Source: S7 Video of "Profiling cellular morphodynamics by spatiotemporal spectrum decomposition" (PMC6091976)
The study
The authors film single Cos7 cells (monkey kidney, fibroblast-like) on fibronectin-coated glass, track protrusion and retraction of the cell edge in small sectors, and analyse the frequencies and amplitudes of that motion.

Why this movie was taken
It is one of two example cells in which Vav2, an activator of Rho-family GTPases such as Rac1, is acutely blocked with light. The cell expresses a photo-inhibitable Vav2 construct tagged with YFP; mCherry-lifeAct labels actin. Which channel the grey image shows is not stated. Pulsed blue light inhibits Vav2 from 6 to 18 min; before and after there is no inhibiting light. Widefield epifluorescence, 40x, one frame every 10 s for 30 min; clock in min:s. Coloured lines are computed cell outlines, blue for early to red for late (colour bar 0 to 30 min), and they accumulate. The grey image looks the same in the first and last frames, so it may not be updated. Scale bar 25 µm.

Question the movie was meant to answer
Does the motion of the cell edge differ before, during and after Vav2 inhibition, and where along the edge?

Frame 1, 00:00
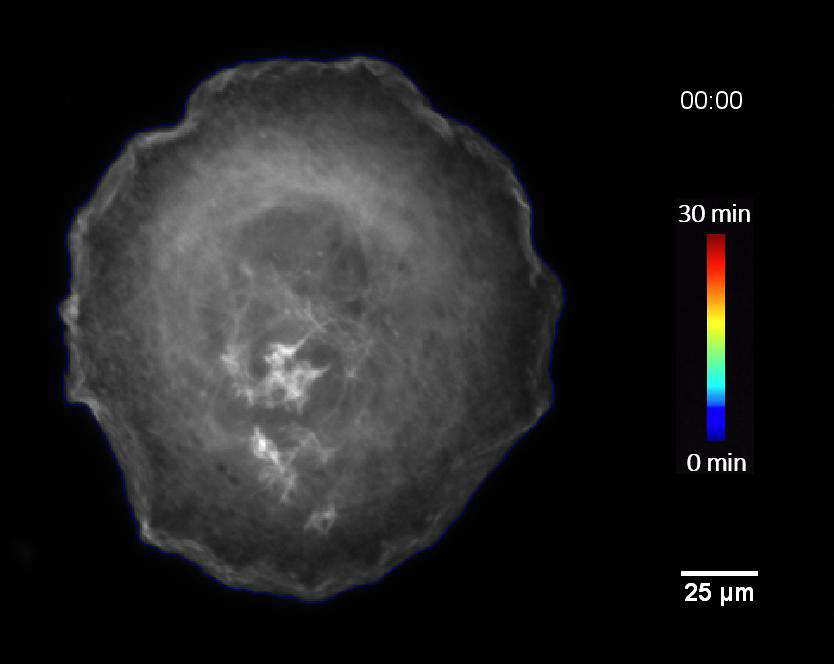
This Cos7 cell moves its edge by balancing two forces. Actin polymerisation pushes the membrane outward, while myosin contraction, retrograde actin flow and membrane tension pull it back. In other cells, Vav2 loads Rho-family GTPases with GTP. Active Rac1 then drives branching through WAVE and Arp2/3 and builds lamellipodia, while the Vav2 target RhoA can also promote contraction. Blue light will switch off the photo-inhibitable Vav2 from 6 to 18 min, testing how much the edge's rhythm of protrusion and retraction depends on this activator. Other GEFs, and probably endogenous Vav2, could sustain some motion.

Now, before inhibition, the cell is widely spread, about 160 to 175 µm across, with no single front or rear. Its periphery is nevertheless uneven: rounded lobes on the upper side suggest local protrusion, whereas straight or slightly concave spans between pointed corners, as at the lower right, suggest edge under tension between adhesions. A bright, folded rim fits actin-rich lamellipodia or ruffles, though the channel is not stated, so it could also be Vav2-YFP or thicker membrane. The bright branched clusters below the dim, probably nuclear, area are of uncertain identity. A single outline gives shape, not motion, so whether any lobe is advancing is still unknown.

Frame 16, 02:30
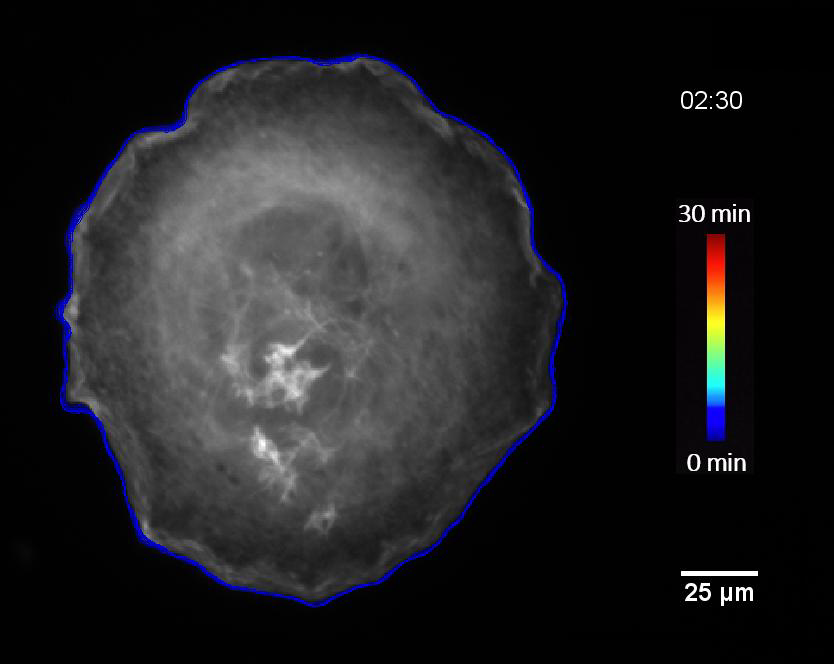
Before inhibition, the cell keeps its area nearly constant while the edge moves locally, as expected if actin assembly and rearward pull almost cancel. Over 2.5 minutes the average edge shifts inward by no more than about half a micron, but single stretches move 1 to 3 µm in opposite directions. The corner below the small left bump pushes out by 1.5 to 3 µm, mostly within the first two minutes, a net rate of about 1 µm/min. The bump itself does the reverse: it draws back by 1 to 2 µm in the first 90 s or so, then starts to turn outward again. The upper left flank and the notch between the upper lobes also give ground, whereas the straight lower-right span barely moves, which fits edge held under tension between adhesions but does not prove it.

Such patchiness suggests that Rac-driven branching, adhesion or contractility differs between sectors, but none of these is measured here. Two neighbours only some 20 to 30 µm apart moving oppositely points to local control rather than drift of the whole cell. The rounded upper lobes advanced little, so their shape did not predict strong protrusion. This is the start of the Vav2-active baseline.

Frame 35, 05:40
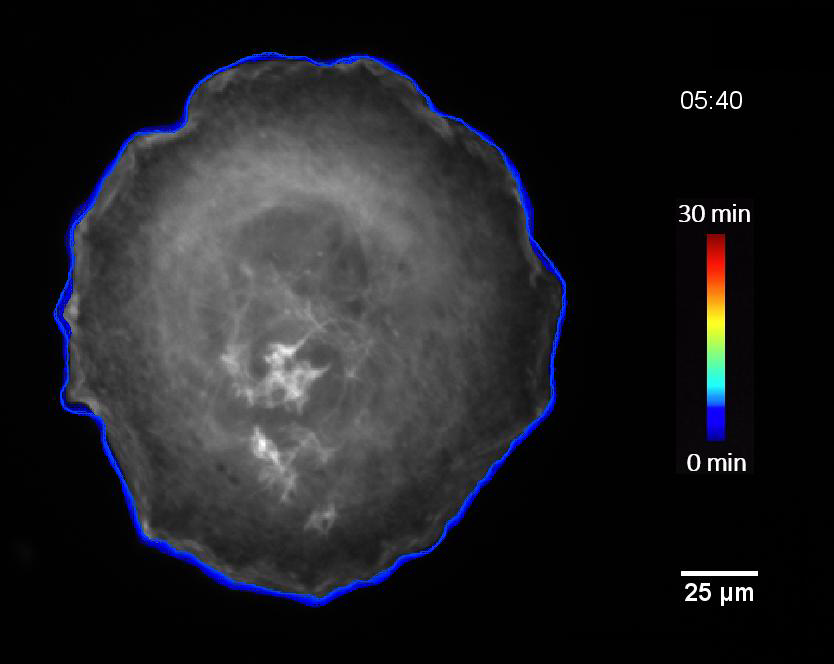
Still with Vav2 uninhibited, the cell first lets stretches of its edge cycle independently, and from about 04:30 begins a slow net retreat. The small left bump completes a cycle: after its early withdrawal it pushes back out by about 2 µm between roughly 02:30 and 05:00, slightly past where it began. The crown of the upper left lobe bulges outward by about 1 µm, gradually from about 03:00. Meanwhile the underside recedes to about 2 µm inside its starting position, and the lower left and upper left flanks also give ground.

The average edge moves inward by about half a micron, mostly after 04:30, at roughly 0.3 to 0.4 µm/min. Opposite movements at separate sites argue against drift of the whole cell and fit locally regulated actin assembly, adhesion and contraction, though none is measured here. Because pullback is already spreading while Vav2 is active, a retreat under the light cannot simply be credited to losing Vav2.

The lower right span, quiet until now, also has a broader band and a small scallop, so it is not simply clamped.

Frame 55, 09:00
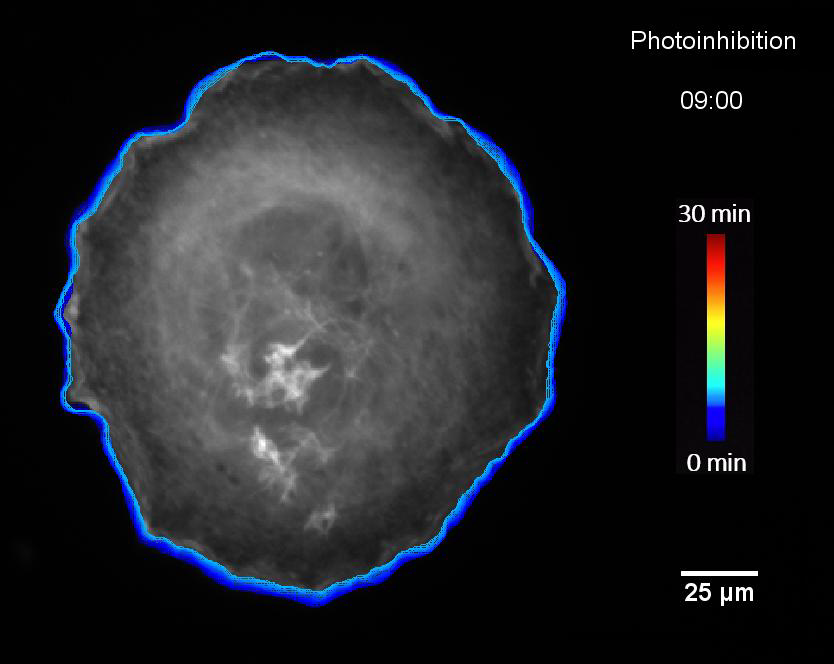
With blue light now inhibiting Vav2, the cell continues the inward drift that began about 90 s before the light, and more of its perimeter joins in. The average edge recedes by about 1.1 µm between 06:00 and 09:00, near 0.4 µm/min, hardly faster than in the last 90 s of the baseline. There is thus no clear break when the light comes on. What does change is the extent: about 60% of the perimeter lay more than half a micron inside its starting position at 06:00, and about 85% does now.

The right flank, lower right span, underside and upper left flank all recede by 1 to 2 µm. The shoulder of the upper left lobe, nearly still until about 07:00, draws back fastest, by about 2 µm, and the small left bump loses about 1 µm. The crown of that lobe stays close to its outer limit.

Probably less Rac-driven branching lets contraction and retrograde flow win at sites that had been holding, with adhesions or other GEFs sustaining the crown; none is measured here. A spontaneous retreat already under way would look similar, and blue light itself or fading fluorescence, which can shrink a computed outline, could contribute.

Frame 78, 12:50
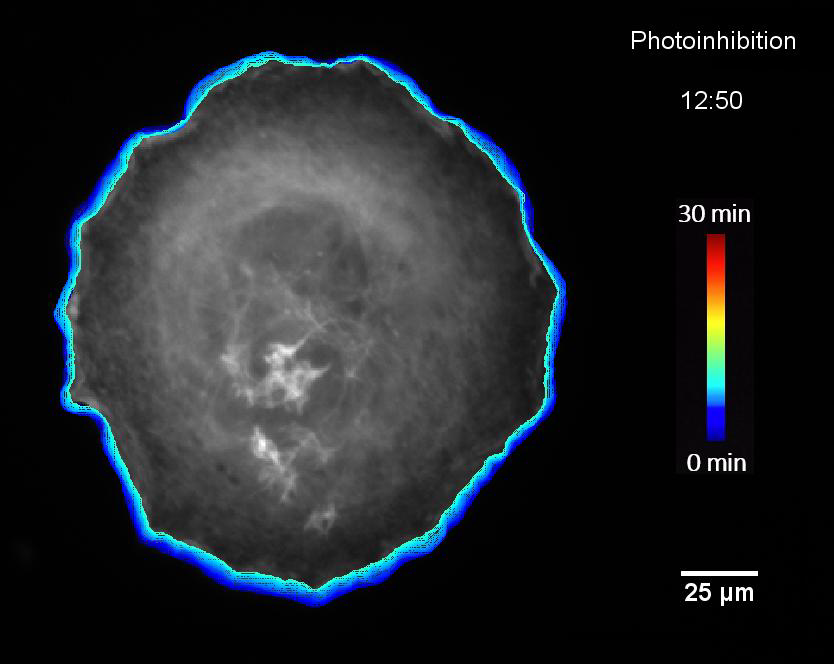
Nearly seven minutes into Vav2 inhibition, the cell is still losing ground at its edge, with no new front advancing anywhere. The average edge has moved inward by a further 1.5 µm since 09:00, about 0.4 µm/min, and is slowing toward the end of the interval. The last holdouts have given way: the crown of the upper left lobe, near its outer limit at 09:00, has withdrawn by about 2 µm, and the small left bump and the corner below it by about 1.5 µm.

The outward-bulging parts of the edge retreat, including the right-hand corners by about 1 µm, while the notch at the top and the concave points at the upper right and upper left hardly move. The outline therefore flattens toward these fixed points. Adhesions may hold them, though none are visible here. Such slow retreat fits actin assembly that is weakened but still working against retrograde flow and contraction, rather than a burst of contractility. Other GEFs or endogenous Vav2 could supply the remaining activity. A blue-light effect or fading signal at the computed boundary remains possible, although the uneven retreat argues against a purely uniform shrinkage of the outline.

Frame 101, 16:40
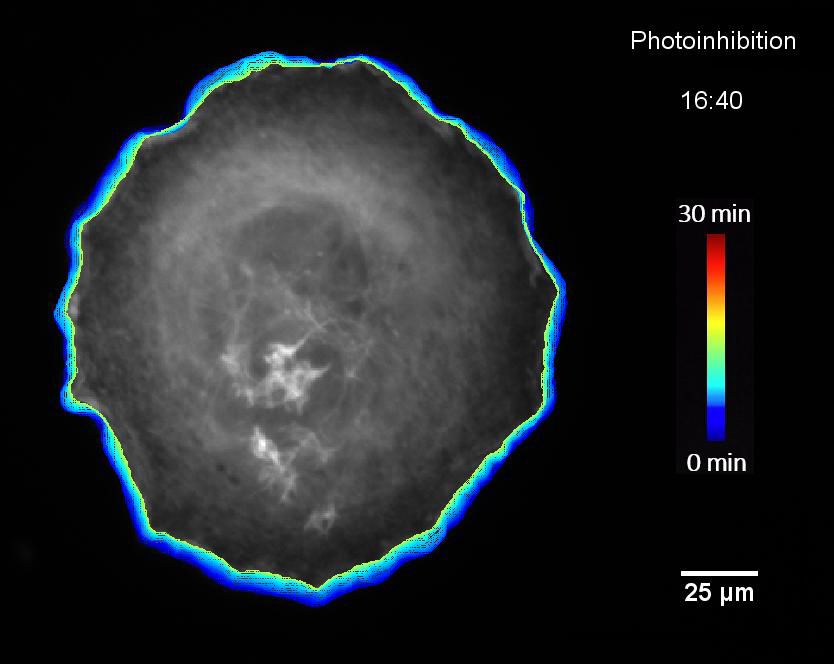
After more than ten minutes of Vav2 inhibition, the cell appears to be settling toward a new balance: its edge still gives ground, but more slowly. The average edge has moved inward by only about 0.6 µm in nearly four minutes, against 1.5 µm over the previous interval, and by the last minute it creeps at about 0.1 µm/min. Along the underside, left flank and lower right span the newest outlines hug the inner margin of the earlier ones. No stretch makes a clear re-advance.

The exception is the crown of the upper left lobe, which has withdrawn by a further 1 to 1.5 µm, almost to the level of the neighbouring notch. The right-hand corners have slipped back by about another half micron as well, so the corners are not anchored; it is the concave points that stay put. Several bulging spans now run straighter between those points, as expected if tension pulls weakly protruding edge taut between firmer attachments.

Residual actin assembly, perhaps driven by other GEFs, or adhesion resistance probably now nearly offsets the inward pull. The outlines cannot distinguish these, and signal fading that levels off could also slow the computed retreat.

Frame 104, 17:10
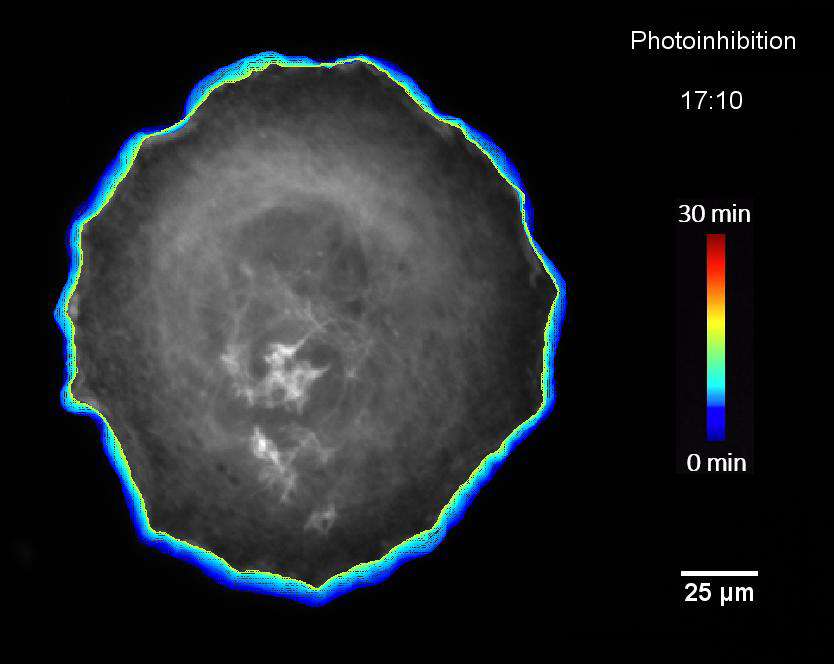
The cell holds its edge almost still over these 30 seconds, with Vav2 still inhibited. The newest outlines fall on top of the previous ones along the inner margin, including the right flank, and any difference is no more than about a quarter of a micron, near the limit of what the outlines can resolve. At the slow retreat seen since 12:50, the edge would move only about 0.1 µm in this time, so the cell could still be creeping inward undetected.

What the interval does argue against is a fast local burst of protrusion or a sudden collapse. That fits the near-balance suggested at 16:40, with residual actin assembly and adhesion probably offsetting retrograde flow and tension, though it does not tell these apart. The cell therefore approaches the end of the inhibiting light at 18:00 in a drawn-in, quiet state, a useful reference for judging any recovery.

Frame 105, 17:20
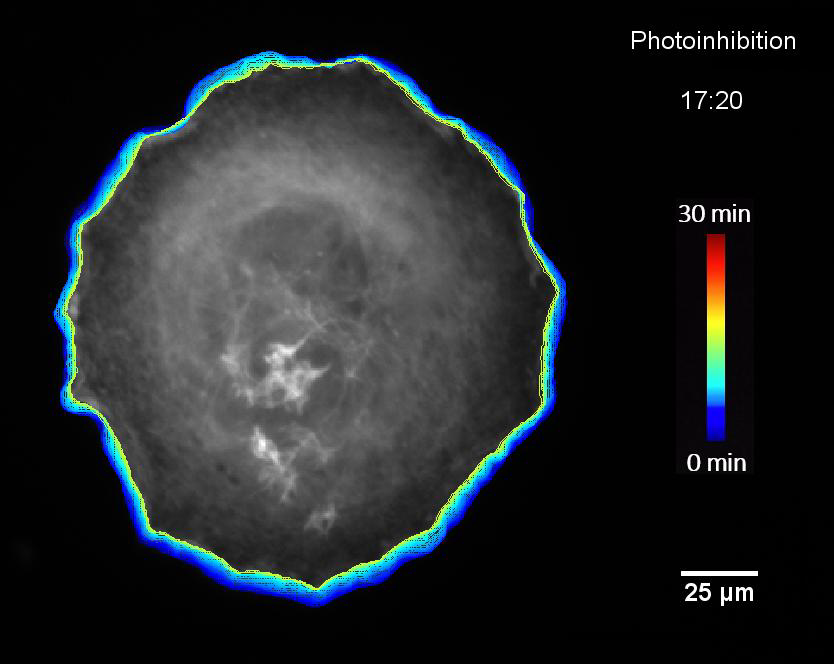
The cell does not retract in these 10 s; its whole outline is displaced slightly sideways. On the right side, from the upper right flank past the blunt corner, the newest outline separates from the previous ones as a thin line about 0.5 µm inside them. On the lower left flank it lies outside the recent edge instead, by a similar amount.

Inward on one side and outward on the other, at the same moment and around most of the perimeter, is what a small shift of the stage, focus or image registration would give. A pulse of contraction would pull edges inward, and would probably do so unevenly, as the earlier patchy retreat did. A real crawl of the whole cell by half a micron in 10 s would be about 3 µm/min, many times faster than anything this edge has done in the last minutes, and Vav2 has been inhibited for over 11 minutes without any new trigger. The biological reading is unchanged: the cell sits near balance in its drawn-in state, and steps of about half a micron in a single frame should not be read as edge motion.

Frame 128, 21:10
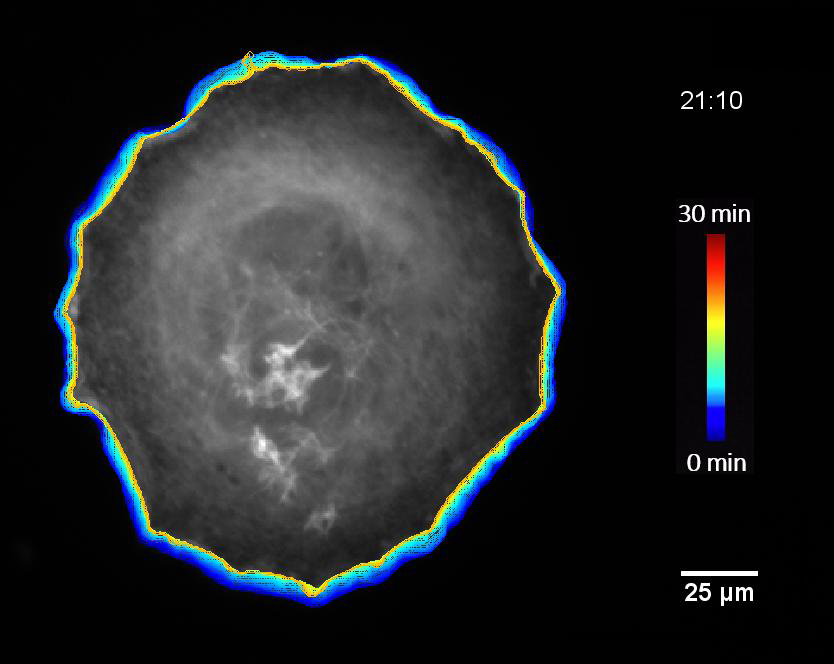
The cell has not rebounded in the three minutes since the inhibiting light ended at 18:00. Its average edge has stayed within about 0.1 µm of where it was at 17:20, so the retreat had already levelled off while Vav2 was still inhibited, and the end of the light did not stop it.

Under this flat average, sites are starting to diverge. The lowest tip has moved back out by 1 to 2 µm, beginning at about 19:00. The lower right span and the upper left flank have meanwhile crept inward by another half micron or so. The 17:20 displacement left no lasting change.

On the upper left lobe a finger about 5 µm long and 2 µm wide appears between 20:10 and 20:20, and the following outlines keep tracing it, leaning and shortening, to 21:10. It is therefore not a single outline error. About 30 µm/min would be very fast for a growing filopodium, so it is more likely a ruffle, a bleb or a thin extension that just became bright enough to be included; the grey image, which is not updated, cannot show which.

Such patchy re-advance would fit Vav2 recovering and Rac-driven assembly restarting first at favourable sites. Ordinary local fluctuation could look the same, and neither Vav2 nor Rac activity is measured here.

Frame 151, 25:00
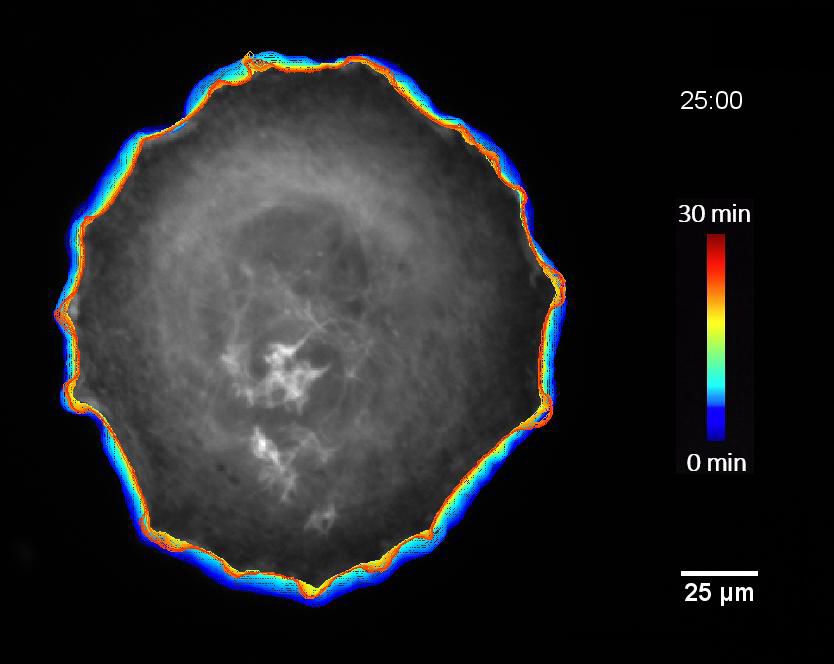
The cell has resumed protruding, but only at its convex corners, while the flanks between them keep receding. The two right-hand corners start outward between 21:10 and 22:10: the upper one gains about 2 µm by 22:30, and the lower one about 3 µm by 23:20, reaching its starting outline. The corner below the small left bump gains about 1 µm over the same time, and the lower left corner with the adjoining underside about 2.5 µm by 25:00. The small left bump pushes out last, its tip regaining its old outer limit by 25:00. The lowest tip adds about another micron and holds it.

At the same time the upper left flank slips inward by roughly half a micron or more and the lower right span by a little, so the average edge gains only about 0.2 µm. The corners had retreated with the rest of the edge during the light, so they are now its most mobile sites. Perhaps their adhesions support new actin assembly as Vav2 recovers, while tension keeps drawing the flanks in; neither is measured. The corner advances begin three to four minutes after the light ended, which fits gradual recovery, but spontaneous fluctuation or release from blue-light stress could also explain it. Signal fading alone would not produce outward bulges.

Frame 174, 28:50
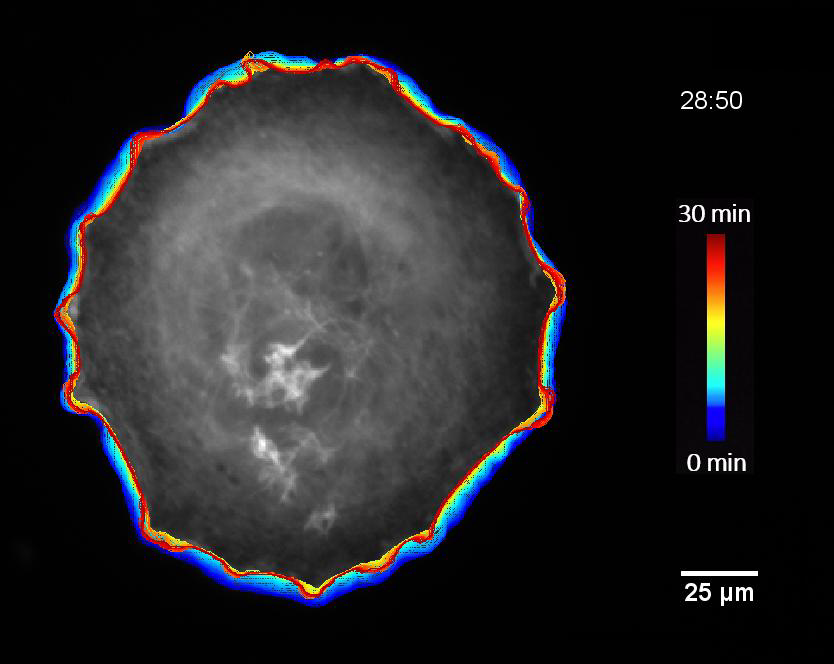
Nearly eleven minutes after the inhibiting light ended, the cell is still protruding from short, scattered stretches, but the early sites are beginning to give ground and the starting spread is not regained. By about 27:00 a small point pushes out roughly 1 µm at the top, between the two upper lobes. The upper corner of the upper left flank then widens outward by about 2 µm by 27:40, and near 28:10 to 28:50 small knobs appear just above the lower right-hand corner and on the upper right flank.

The upper right-hand corner meanwhile slips back by about 1 µm from its earlier advance and the lower one by about half a micron, so protrusion at these corners is turning over rather than building a front. The right and lower right flanks stay at their inner limit, and the upper left flank recedes a little further. Gains and losses nearly cancel: the average edge is most advanced near 26:40, only about 0.3 µm beyond its minimum, against some 4 µm lost earlier.

This pattern fits Rac-driven actin assembly restarting where adhesions probably support the edge, with tension still restraining the spans between. Vav2 recovery could explain it, but motion has resumed without returning to its starting state. Spontaneous fluctuation or lingering blue-light stress remains possible in a single cell.

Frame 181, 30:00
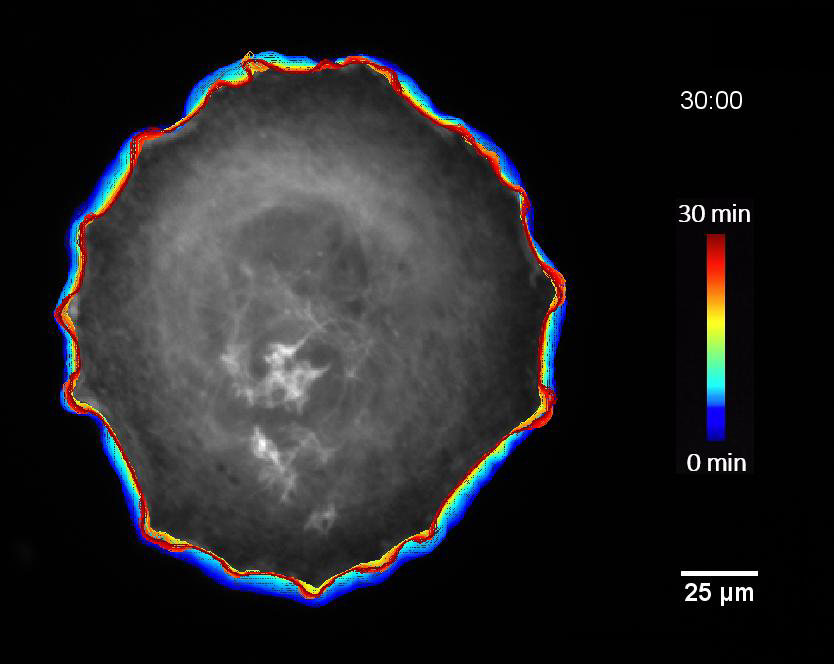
The cell ends the recording close to balance, with only small local adjustments of its edge. Over these 70 s the newest outlines mostly retrace those of the last few minutes. The upper left corner keeps its advance and the small left bump most of its own, the right-hand corners lie somewhat inside their furthest reach, and the spans between stay drawn in. Assembly at the corners is therefore probably only just matching retrograde flow and tension, and no new front has started.

Taken together, this cell moved locally during the early baseline, began a slow retreat about 90 s before the light, and kept retreating at a similar pace as the light came on. It levelled off a minute or more before the light ended, having lost about 9% of its area, then re-advanced at corners after a delay of minutes without regaining its starting spread. That sequence is compatible with Vav2 supporting protrusion through Rac, but the early start and early plateau mean it does not show it. Neither activity is measured, and one cell without a light-only control cannot exclude blue-light stress or spontaneous contraction. Accumulated, overlapping outlines also hide whether the rhythm of cycling, rather than net position, changed.

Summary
This Cos7 cell holds its edge through a balance: actin assembly pushes outward, while retrograde flow, contraction and tension pull back. In other cells, Vav2 activates Rac-family GTPases, which favour branched actin and protrusion, and Rac activity is closely coupled to local protrusion (PMC10724141).

Before inhibition, separate stretches of edge advanced or retreated by 1 to 3 µm, and the small left bump completed a cycle of withdrawal and re-advance within about five minutes. From about 04:30, still before the light, the average edge began to retreat. During inhibition (6 to 18 min) this retreat spread around almost the whole perimeter at about 0.4 µm/min, little faster than in the last 90 s of baseline. It slowed after about 12 min and levelled off by about 17 min, with an average loss of 4 µm (up to about 6 µm on the underside and upper left flank) and about 9% of the area. Bulging stretches and corners retreated, while concave points hardly moved, so the outline flattened.

After the light ended, the average edge stayed flat. The lowest tip advanced from about 19:00 and the right-hand corners from about 21:30, followed by other short stretches, while the upper left and lower right flanks crept further in. Only about 0.3 of the 4 µm was regained on average. Partial Vav2 recovery may contribute, but neither Vav2 nor Rac activity was measured.

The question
Partly answered. Net edge motion differs between the periods: mixed local movement, then early retreat, before the light (00:00 to 05:40); widespread retreat that levels off during it (09:00 to 17:10); and patchy re-advance after it (19:00 to 30:00). The location also differs: retreat is greatest along the underside, upper left flank and lower right span, whereas recovery favours convex corners.

The movie does not tie the change firmly to Vav2. The retreat began before the light without a clear change of pace when it came on, and stopped before the light ended. The study's other inhibited cell, by contrast, follows the light more closely: it shrinks to a minimum about 1.5 min after the light ends and then spreads again steadily, all the way to 30:00. A quiescent cell from the same study, filmed without inhibiting light, keeps its net position for 30 min, so imaging alone need not cause a retreat. That is not a light-only control, however, so blue-light stress, spontaneous contraction and an effect of signal fading remain possible. Whether the frequency or amplitude of cycling changed is hidden by overlapping outlines, and occasional sideways jumps of the outline, such as at 17:20, limit what can be read below about half a micron.

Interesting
1. Recovery concentrates at convex corners, which had retreated with the rest (the lower right-hand one by 2 to 3 µm before 18:00) and then regained most or all of it, while neighbouring flanks kept receding. Adhesions there may support new actin assembly. The pattern is clear, the cause is not. Imaging paxillin and a Rac biosensor during recovery, or repeating on micropatterned fibronectin, would test it.

2. Most re-advance lagged the end of the light by three to four minutes, although the lowest tip moved after about one. The lag could reflect slow Vav2 reactivation, Rac signalling or rebuilding of adhesions, or no link to the light at all. Varying the light duration while measuring Vav2 membrane recruitment and Rac activity, with light-only controls, would separate these.

3. The retreat began before inhibition and levelled off while it continued. Either a spontaneous contraction ran its course, with Vav2 loss at most prolonging it, or other GEFs, endogenous Vav2 or adhesions came to balance the pull. A longer baseline, several light cycles in one cell, and Rac or myosin inhibitors, with a volume dye to define the edge, would help.

